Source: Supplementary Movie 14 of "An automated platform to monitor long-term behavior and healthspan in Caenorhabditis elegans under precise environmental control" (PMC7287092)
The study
The authors built an automated microfluidic system that houses single worms in chambers under controlled temperature and food, and films them repeatedly as they age, across genotypes, food levels and temperatures.

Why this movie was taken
It is one of three example animals of the insulin/IGF-1 pathway mutant daf-2(e1368). A single worm in one circular chamber (1.5 mm diameter) is shown in one panel, in greyscale under red LED light with no fluorescent marker. Liquid with E. coli HB101 food flows through continuously, with a stronger 5 s pulse every hour; compound C22 makes progeny inviable. L4 to Day 1 adult: 20 °C, food OD600 10; from Day 2 adult: 25 °C, OD600 5. The movie joins short clips from successive ages, with the age printed in the frame, so time jumps between clips. The system recorded 10 s clips at 14 frames per second, twice an hour; the movie plays at twice real speed. No scale bar.

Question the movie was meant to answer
How do this worm's appearance and movement compare at different ages in the chamber?

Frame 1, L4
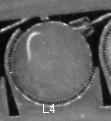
The system is a single *C. elegans* hermaphrodite carrying daf-2(e1368), a mutation that weakens its only insulin/IGF-1 receptor. Normally, food-linked insulin-like peptides activate DAF-2, and the kinase cascade below it keeps the transcription factor DAF-16/FOXO out of the nucleus. With weaker signalling, DAF-16 turns on stress-resistance and metabolic genes, and in other studies such animals live much longer. The allele is temperature-sensitive, so the move to 25 °C on Day 2 should reduce signalling further, after the larva is past the stage at which it could become a dauer. Movement comes from motor neurons that contract dorsal and ventral body-wall muscle in alternation, while the pharynx pumps in the flowing bacteria. The clips will test how size, tissue appearance and this neuromuscular output hold up with age.

Now the worm is in L4, the last larval stage, when the gonad and vulva are finishing development, though neither can be resolved here. Its body is slim, smooth and about half the chamber diameter long, roughly 0.7–0.8 mm, as expected before adult growth. It is bright probably because gut granules and other tissues scatter light, and it fades at the tapered ends. One hook-like bend near one end fits muscle shortening along one side, but a single frame cannot show how vigorously it swims.

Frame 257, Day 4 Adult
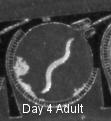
The young worm is a strong swimmer, and its activity falls as it becomes a large reproductive adult. In the L4 clip it swims along the chamber wall, travelling about 2 mm in a few seconds while whole-body bends flip from side to side, so its motor neurons alternate dorsal and ventral muscle quickly. On Day 1 it still reverses its whole body from one sample to the next, but beats in place, perhaps because a longer body fits less freely in the chamber. On Day 2 the trunk holds one curve while only the ends shift. On Day 3 mainly the end at the side wall swings. The early drop may be confinement, rest in food or the move to 25 °C, and cannot yet be called ageing.

Body length rises from about 0.73 mm at L4 to 1.14 mm on Day 1 and 1.35–1.4 mm on Days 3–4. Growth this large shows that weakened DAF-2 signalling has not arrested the worm. The intestine probably absorbs the bacteria and supplies yolk to the oocytes, while the enlarging gonad and gut widen the body.

From Day 2, pale clumps lie against the chamber wall, and they are more spread out by Day 4. They are probably laid eggs that C22 has made inviable, trapped by the outlet sieve, but aggregated bacteria could contribute. The darker liquid from Day 2 fits the lower food density.

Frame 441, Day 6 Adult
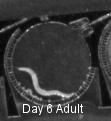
The worm switches between activity and rest rather than declining steadily. On Day 4 it barely moves, mostly shifting one end. On Day 5 it reverses its curves and relocates within the clip, so motor neurons and body-wall muscle can still drive large, coordinated bends. On Day 6 it holds one shallow S-shape beside the outlet wall throughout, too constant to be a repeated swimming phase. This is probably quiescence, since it was so mobile a day earlier. Other studies link strong daf-2 alleles to adult quiescence that depends on DAF-16, although e1368 is usually milder. Early motor decline cannot be excluded from one short clip.

The body remains smooth and about 1.3–1.4 mm long, with no sign of shrinkage.

The clumps spread along the outlet by Day 5 and are mostly gone by Day 6. If they are eggs, flow is now removing them faster than she lays them, probably because self-sperm are running out. Stronger flushing of bacterial aggregates would look the same.

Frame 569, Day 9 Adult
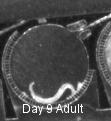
The worm is spending most of its sampled time at rest, yet its neuromuscular system still produces new postures from day to day. On Day 7 it holds a long body with one tight hook, and on Day 8 an S-shape with at most a slight shift at the tips. By Day 9 its bends have rearranged into a deep curve and an opposing arch. Flow could push it along the outlet, but these regular, opposed curves suggest that dorsal and ventral muscle still contract. Day 9 activity cannot be judged from one posture.

Three successive days of near-stillness fit repeated rest. Low DAF-2 signalling is not an obvious cause, because e1368 belongs to the milder allele class whose adults are reported to behave normally at 25 °C, unlike e1370 (PMC12324348). Feeding to satiety, confinement or early motor decline remain possible. A response to the hourly pulse would help separate them.

The body remains smooth and full, about 1.3–1.4 mm long, with no obvious wasting. Its brighter look on Day 9 is probably illumination, since the neighbouring chamber also brightens. Clumps stay sparse, consistent with little or no egg-laying.

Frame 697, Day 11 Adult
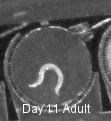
The worm is still capable of movement, so its stillness is not permanent loss of muscle function. On Day 9 it holds its bent posture throughout, extending the run of near-still clips to four days. By Day 10 it lies in open liquid away from the outlet. The outlet-side end first curls inward, then swings outward past where it began, and the trunk bend next to it shifts, while the hook at the other end hardly changes. Local motor circuits are therefore still driving body-wall muscle in both directions, though without the whole-body reversal of bends seen on Day 5. If that end is the head, this is probably exploratory or feeding movement during partial rest; weakening of whole-body motor output is equally possible. The new deep arch on Day 11 shows a changed posture, but not yet its vigour.

The body remains full, about 1.35–1.4 mm long, so it has not shrunk. Small bright spots on Day 11 could be gut granules or reflections, so they do not establish tissue ageing.

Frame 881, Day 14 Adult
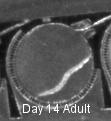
The worm keeps switching postures between days but holds them still within a clip, so its muscles are working while activity is off when sampled. On Day 11 the arch stays fixed, and on Day 12 a deep J beside the outlet, with a hooked far end, holds throughout. On Day 13 the body has curled back around itself and keeps this tight coil through the whole clip. By Day 14 it is stretched into a shallow S across the chamber, with one end at the side wall. A coil held without visible movement probably needs lasting contraction along one side, while the long S fits more balanced dorsal and ventral tone, so the body is not rigid. Other studies report more curling in swimming worms as they age (PMC4102393); one curled posture is only a hint of that here. Day 14 is a single view, so its vigour is unknown.

Three still clips in a row after the Day 10 movement fit prolonged rest, but motor decline fits too. Body length remains about 1.3–1.4 mm. The Day 14 body looks slightly slimmer toward the wall-side end, perhaps from extension or rotation, and this does not establish wasting.

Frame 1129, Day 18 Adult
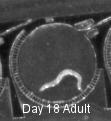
The worm wakes strongly on Day 15, showing that its motor circuits were intact through the preceding rest. In that clip it lies in open liquid and the end away from the outlet sweeps repeatedly: it bends one way, curls back into a hook, straightens and then arches the other way, with the bend running into the mid-body. The opposite end keeps its small hook almost in place, so the worm bends vigorously without travelling. This local reversal far from any wall needs motor neurons alternating dorsal and ventral contraction. The leading, more mobile end is probably the head.

The clips around it are quiet. On Day 14 the worm keeps its stretched S, with slight shifts at the wall-side end. On Day 16 it lies against the outlet with one end raised, and on Day 17 it is nearly straight and motionless. It is deeply arched on Day 18, where the opening view gives no measure of vigour. A strong bout with quiet days on either side argues against paralysis and favours intermittent rest over steady motor loss.

The fuller outline on Day 15 suggests that the slimmer Day 14 look was posture, not wasting. Length is about 1.25–1.4 mm, so any shrinkage is slight.

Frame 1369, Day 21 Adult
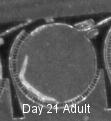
The worm is active on three successive days late in its third adult week, its longest run of movement since early adulthood. On Day 18 one end slowly swings from pointing inward to pointing out at the outlet wall, while the other half stays almost fixed. On Day 19 the same half beats strongly: it rises, flattens, coils into a hook and then arches the opposite way, and the trunk reverses its curve along with it. On Day 20, in open liquid, a deep U becomes an S as the mid-body reverses, the moving end straightens, and its hook re-forms. Flow would not reverse local curvature again and again, so motor neurons are alternating dorsal and ventral contraction through much of the trunk.

The opposite end keeps a fairly constant bend throughout, as on Day 15. If the mobile half is the head, bends start there and fade before the tail, which could mean a resting or weakened rear motor circuit.

By Day 21 the worm is completely still, much of its body along the outlet and one end standing clear, perhaps by muscle tone or body stiffness. The switch within a day favours alternating active and resting states over steady motor loss. Length is about 1.25 mm while it bends, a little below Days 3–11.

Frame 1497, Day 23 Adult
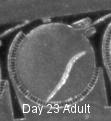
The worm's motor system still produces whole-body bending at Day 22, so its stillness at Day 21 was again reversible. The clip opens with the trunk pressed along the outlet and the free end bent; that end straightens and reaches the side wall. The body then lifts off the outlet, takes on a shallow wave, and straightens along one half while a sharper bend re-forms near the side-wall end. Outflow should press the body toward the sieve, so leaving it probably reflects active dorsal and ventral muscle. The bends are shallower than the deep reversals on Days 5 and 20, which could mean weaker contraction, although contact with the side wall may limit movement.

On Day 23 the worm holds an open S throughout, one end at the outlet and the other free. Alternating rest and activity persists, without separating rest from moderate motor decline.

Body length remains about 1.3 mm. The Day 23 body tapers more toward the outlet and shows bright spots, perhaps gut granules or a changed tissue texture, but rotation or illumination could also explain this.

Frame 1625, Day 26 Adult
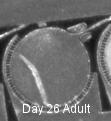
The worm goes from complete rest to slow, modest movement. On Day 24 the body lies almost straight, with one tip at the outlet, and holds that line throughout the clip. On Day 25 it carries several alternating bends, suggesting opposed dorsal and ventral muscle tone. Early in that clip the half near the side wall changes its curve and the mid-body bend eases; after a pause the trunk straightens further and the side-wall end kinks sharply. Changes in both trunk and end mean that motor circuits along much of the body are active, though weakly. By Day 26 the worm has a shallow arch, but a single view cannot show its vigour.

Nothing here matches the whole-body bending on Day 22 or the deep reversals on Days 19 and 20. This tilts the balance a little toward motor decline, although rest still fits such short samples.

Length is about 1.25–1.3 mm on Days 24 and 25, and the Day 25 body looks slightly slimmer. This could be early tissue loss, but rotation could also explain it. A bright haze that appears in the chamber from Day 24 is probably settling food bacteria.

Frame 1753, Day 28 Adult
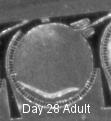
The worm switches from rest to whole-body bending once more on Day 26, so its neuromuscular system can still drive the trunk late in the fourth adult week. Within that short clip, the shallow arch becomes several opposed bends, then the mid-body relaxes to a gentler curve while the outlet-side end hooks the other way. Flow might swing the body, but curvature changing separately in different segments is better explained by motor neurons shifting contraction between dorsal and ventral muscle. This weakens the tilt toward motor decline in my last note.

Stillness then returns: on Day 27 the worm holds a shallow wave throughout. By Day 28 it has settled into a broad V close to the outlet, but this single view cannot show its vigour. Alternating rest and activity fits well, although bends shallower than those on Day 5 or 20 leave room for gradual weakening of muscle or its motor input.

Length, about 1.2–1.25 mm, is at most slightly below that of the previous days.

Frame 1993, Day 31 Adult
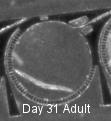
The worm is active in two successive clips and then goes still, so its motor neurons and body-wall muscle still work at the end of the fourth adult week. On Day 28 it holds the broad V at first, then starts abruptly: one end hooks, the trunk lifts into an S, and a pronounced opposing arch forms toward the other end. On Day 29, in open liquid, one end first curls into a tight hook, holds it, then uncurls and bends the other way while the trunk straightens. Flow could reposition the body, but curling and reversing away from the outlet is better explained by contraction switching between dorsal and ventral muscle. The hooking end is probably the head. Onset within a clip shows how quickly the worm can leave rest.

The worm is nearly straight and still on Day 30, and on Day 31 it holds a shallow arch throughout. After such recent movement this fits renewed rest, although the trunk's smaller response on Day 29 leaves room for partial motor decline.

Length is about 1.2–1.3 mm, and the slimmer look on Days 30 and 31 may simply be extension. The faint rod nearby, unmoved between those days, is more likely debris than a larva, since C22 makes progeny inviable.

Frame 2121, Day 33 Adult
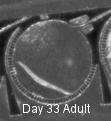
The worm becomes strongly active on Day 32 and is resting again by Day 33, so its muscles can still bend the trunk deeply in the fifth adult week. Within the Day 32 clip the free half goes from a broad arch to nearly straight, then folds into a tight arch, which opens again, while the outlet-side end stays tightly hooked. Flow is unlikely to tighten and relax a bend like this, so motor neurons are probably still grading contraction.

All these bends curve toward the same side, unlike the reversals on Days 5 and 20. This could be one phase of swimming, or a bias toward one muscle side, as in the curling reported in ageing worms (PMC4102393).

On Day 33 a shallow arch is held with only slight shifts at the free end, fitting renewed rest. Length is about 1.15–1.2 mm, but the hook and an end at the sieve hide part of it, and the fuller Day 32 outline weakens the case for tissue loss. The rod has gone, consistent with debris, and a grainy haze of probable food bacteria has returned away from the worm.

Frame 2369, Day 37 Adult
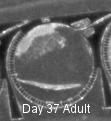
The worm moves in three successive clips before settling again, so its motor neurons and body-wall muscle remain usable through Day 36, though the movement is modest. On Day 34 the body starts almost straight, then the tip at the side wall slowly curls into a hook while the trunk tilts only a little, which fits local contraction near one end. Within the Day 35 clip a clear mid-body bend flattens while the opposing bend at the other end becomes smaller. Separate segments changing curvature fits graded dorsal and ventral contraction better than flow alone.

On Day 36 a small end hook relaxes and the body then shifts in one quick step from a shallow arch to a broad V pressed on the outlet, where it stays. A single strong contraction could do this, but so could a burst of flow pushing a relaxed trunk against the sieve. On Day 37 the worm holds a shallow arch throughout. Nothing here matches the deep bending on Day 32, leaving room for motor decline alongside rest.

Length remains about 1.2–1.25 mm, with no clear wasting. The haze thins on Day 34, then becomes clumps and, by Day 37, a dense band along the wall away from the worm. This is probably aggregated E. coli or biofilm in slow flow, and reduced feeding could contribute.

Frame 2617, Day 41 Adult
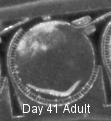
The worm's motor system is still working on Day 41, after four still clips in a row. Early in that clip an elbow in one half loosens and the opposite tip curls into a hook; after a pause the hook opens and the elbow sharpens again. Bends that fade and return at both ends are hard to get from flow alone, so motor neurons are probably still shifting contraction between dorsal and ventral muscle. The mid-body changes less, however, and nothing matches the deep trunk bending of Day 32, so partial motor decline now looks likely alongside rest.

On Days 38 and 39 the worm stays still throughout, in almost the same place and posture, suggesting little net movement between those samples. By Day 40 it has relocated and again lies still, with one end in the bacterial mass; the move could be active or drift, and feeding cannot be seen.

Length is about 1.15–1.3 mm, with no clear wasting. The mass thins, becomes dense on Day 39, then breaks up, fitting E. coli that settles and is intermittently flushed more than steady biofilm growth.

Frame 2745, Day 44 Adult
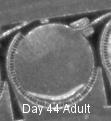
The worm is back in a quiet state after its Day 41 movement, and its postures now need little active muscle to explain them. On Day 42 it holds a shallow arch that drifts very slightly away from the outlet. On Day 43 it stays fixed along the outlet, one end lifted and the other following the wall, and by Day 44 it lies in a smooth arch that nearly matches the wall's curve. Flow pressing a relaxed body against the sieve could produce these shapes and the small moves between days. Rest still fits, since earlier rests reversed, but so does worsening motor decline. Stillness alone does not show death, and the single Day 44 view cannot show vigour.

Length remains about 1.2–1.25 mm. The body looks a little slimmer than in early adulthood, but the difference is close to the limit of resolution and the fainter tapered end may be tilted or out of focus. The bacterial mass has thinned to a faint haze by Day 43, supporting intermittent flushing over steady biofilm growth.

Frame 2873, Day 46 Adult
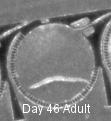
The worm remains quiet, but its Day 46 posture is harder to explain as a relaxed body pressed on the sieve. On Day 44 it holds the wall-following arch throughout. By Day 45 it has shifted along the outlet and lies closely moulded to the wall, again without clear movement, so flow could account for both its place and its shape. By Day 46 most of the body stands off the wall in open liquid, arched away from the outlet with one end at the sieve. This suggests that motor neurons and body-wall muscle changed its shape between samples, probably during an unsampled active bout. A stiff, curved body turned over by the hourly pulse could look similar, so this hints at remaining motor function without proving it. Vigour on Day 46 cannot be judged, and both rest and advanced motor decline still fit.

Length is about 1.25 mm, with no further shrinkage. The thinner sieve-side half on Day 46 may be tissue loss or tilt.

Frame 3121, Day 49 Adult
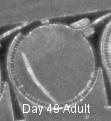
The worm changes shape within a clip at Day 47, the first clear movement since Day 41, which strengthens the hint from Day 46 that its stillness was reversible. It holds the Day 46 arch with only slight drift throughout that clip. On Day 47 it begins as an S whose bend near the side-wall end first sharpens; the S then flattens into one smooth curve along the outlet while both tips stay almost in place. Motor neurons and body-wall muscle probably made and tightened the S, whose crest stands away from the outlet. Its loss could be muscle relaxation, with flow pressing the trunk toward the sieve, so the flattening itself does not prove fresh contraction.

By Day 48 the worm lies motionless in a shallow curve on the other side of the chamber, and on Day 49 it is straighter and fixed throughout, one end at the sieve. Rest remains possible, but such limited movement fits advanced motor decline too.

Length is about 1.25 mm, or slightly less on Day 49 when one end is hidden at the sieve. The fuller Day 47 outline suggests that the thin half on Day 46 was tilt, although the body looks slim again on Day 49.

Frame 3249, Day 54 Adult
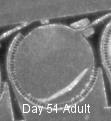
The worm still produces a small, late movement at Day 51 (the chamber wall crosses the printed digit, making it look like 54), so it is probably alive. It keeps a shallow arch almost unchanged through the Day 50 clip. On Day 51 it lies beside the outlet and stays still for most of the clip, then its sieve-side end suddenly bends to lie along the wall while the rest of the body arches slightly more.

Residual motor neuron drive to body-wall muscle best explains this sudden change after stillness. If the bent end is the head, its local circuits may be outlasting stronger trunk control. Flow tugging a relaxed body could look similar, however. The movement is far smaller than the deep trunk bend on Day 32, which favours advanced motor decline, with rest possibly adding to it.

Length remains about 1.25 mm on Day 51, and the fuller Day 50–51 outline weakens the case for tissue loss at Day 49. In another automated study, wild-type worms at 25 °C lived about 12 days on average and daf-2(e1370) about 33 (PMC5484621), so survival this late fits reduced DAF-2 signalling, although this movie has no wild-type control and is of one animal.

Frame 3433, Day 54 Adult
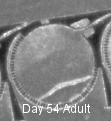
The worm is motionless in every clip but takes a new shape each day, so most of its remaining activity probably falls between samples. On Day 52 one end rests at the sieve and a sharp V-shaped bend stands in open liquid, held with only a trace of drift through the clip. On Day 53 the worm lies along the outlet with several opposed bends that hardly change. Its thin, whip-like free end, probably the tail, shifts slightly at first and then stays put. By Day 54 the worm has moved to a shallow arch standing off the outlet, again held throughout.

Flow folding and carrying a limp or stiff body could make some of these shapes. Against that, a second daf-2 animal in the same device stopped changing and then kept almost the same place and shape for about twelve days despite the hourly pulse. Three quite different postures here therefore suggest unsampled bouts in which motor neurons still contracted dorsal and ventral muscle. Within-clip stillness from Day 52 means such bouts have become rare or brief, which fits advanced motor decline. How strongly the worm contracted cannot be read from held postures.

Length remains about 1.25 mm, with no clear further wasting. The haze away from the worm has thickened since Day 51, probably from settling bacteria.

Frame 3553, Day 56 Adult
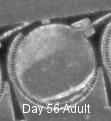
The worm is quiet again, and its shape now needs little or no muscle work to explain it. The Day 54 arch, which stood away from the outlet, has collapsed by Day 55 into a smooth curve along the sieve, held throughout the clip. By Day 56 the worm has slid only slightly toward the side wall and bends more closely to its contour, again without any visible movement. Until now its place or shape has changed clearly between most days, so this near-repeat is a change in itself and resembles what a body that no longer moves would do. Flow pressing a slack body against the sieve could account for both postures. Advanced motor decline or death seems the best explanation, but one repeated posture cannot decide, since Days 38 and 39 also nearly matched and the worm moved again.

A small bump on the mid-body on Day 56 persists through the clip. Its position fits a protruding vulva, described in ageing hermaphrodites, but attached bacteria could look the same. Length remains about 1.25 mm, without clear wasting.

The haze has become a sharply bounded mass away from the worm, probably settled *E. coli*; weaker stirring by the worm might contribute.

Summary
Motor neurons drive alternating dorsal and ventral muscle contraction to bend this worm, while weakened DAF-2 signalling should free DAF-16 to support tissue maintenance and long life. As an L4 it swims around the chamber, and on Day 1 it thrashes in place. It grows from about 0.73 mm at L4 to 1.35–1.4 mm by Days 3–4. Clumps on Days 2–5, probably inviable eggs, were mostly gone by Day 6. From Day 4 it was still in most clips, broken by active bouts. Large or whole-body bending appeared on Days 5, 15, 19, 20, 22, 26, 28, 29 and 32, so stillness was repeatedly reversible. Smaller movements followed on Days 34–36, 41, 47 and 51, some of which could be partly passive. No movement is visible within clips from Day 52, but the posture still changed strongly each day up to Day 55. On Days 55–56 the worm lay almost unchanged along the outlet. Survival to Day 51 is likely and to about Day 54 probable; its state on Day 56 is unknown, although the authors describe these movies as running to the end of life.

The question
The movie answers this largely for one animal. Appearance changes most between L4, when the worm is short and slim, and early adulthood. After about Day 15 length settles near 1.25–1.3 mm, roughly 10% below its peak, and the body looks slightly slimmer late on, without clear wasting. Movement goes from continuous swimming at L4 and Day 1 to intermittent bouts. Clear movement appears in about eight of the clips from Days 1–20, nine from Days 21–40, and three from Days 41–56, so the frequency of sampled activity holds up until about Day 36 and then falls, while bends become smaller after Day 32. In the first of the study's wild-type examples at the same food level, no movement within clips is seen after Day 18. This comparison suggests longer-lasting motor function in this daf-2 worm, but two individuals, short clips and low resolution cannot establish slowed ageing.

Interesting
1. Still clips are interrupted by strong bending (Days 5, 15, 19, 20, 26, 28, 32), which suggests rest rather than weakness. I am moderately sure. It need not be a daf-2 effect: e1368 adults are reported to behave normally at 25 °C (PMC12324348), and the wild-type example is also nearly still in some early clips. Testing responses to the hourly pulse or to touch, and comparing many wild-type and daf-16; daf-2 animals, would separate rest, genotype and decline.

2. Movement was often strongest in, or confined to, one half (Days 10, 15, 18, 19, 34, 51). If that half is the head, its circuits may rest less, or fail later, than those of the rear. Confidence is low to moderate, because head and tail are unresolved and flow may tug a free end. Higher-magnification calcium imaging of head and body-wall muscle with age would test it.

3. Posture changes between days may reveal life that short clips miss. This worm reshaped almost daily to Day 55 despite still clips, whereas a sister daf-2 worm kept nearly one posture from Day 45 to Day 56 under the same hourly pulse. I am moderately sure that most of these changes were active. Filming for hours around a posture change would show whether muscle or flow makes it.

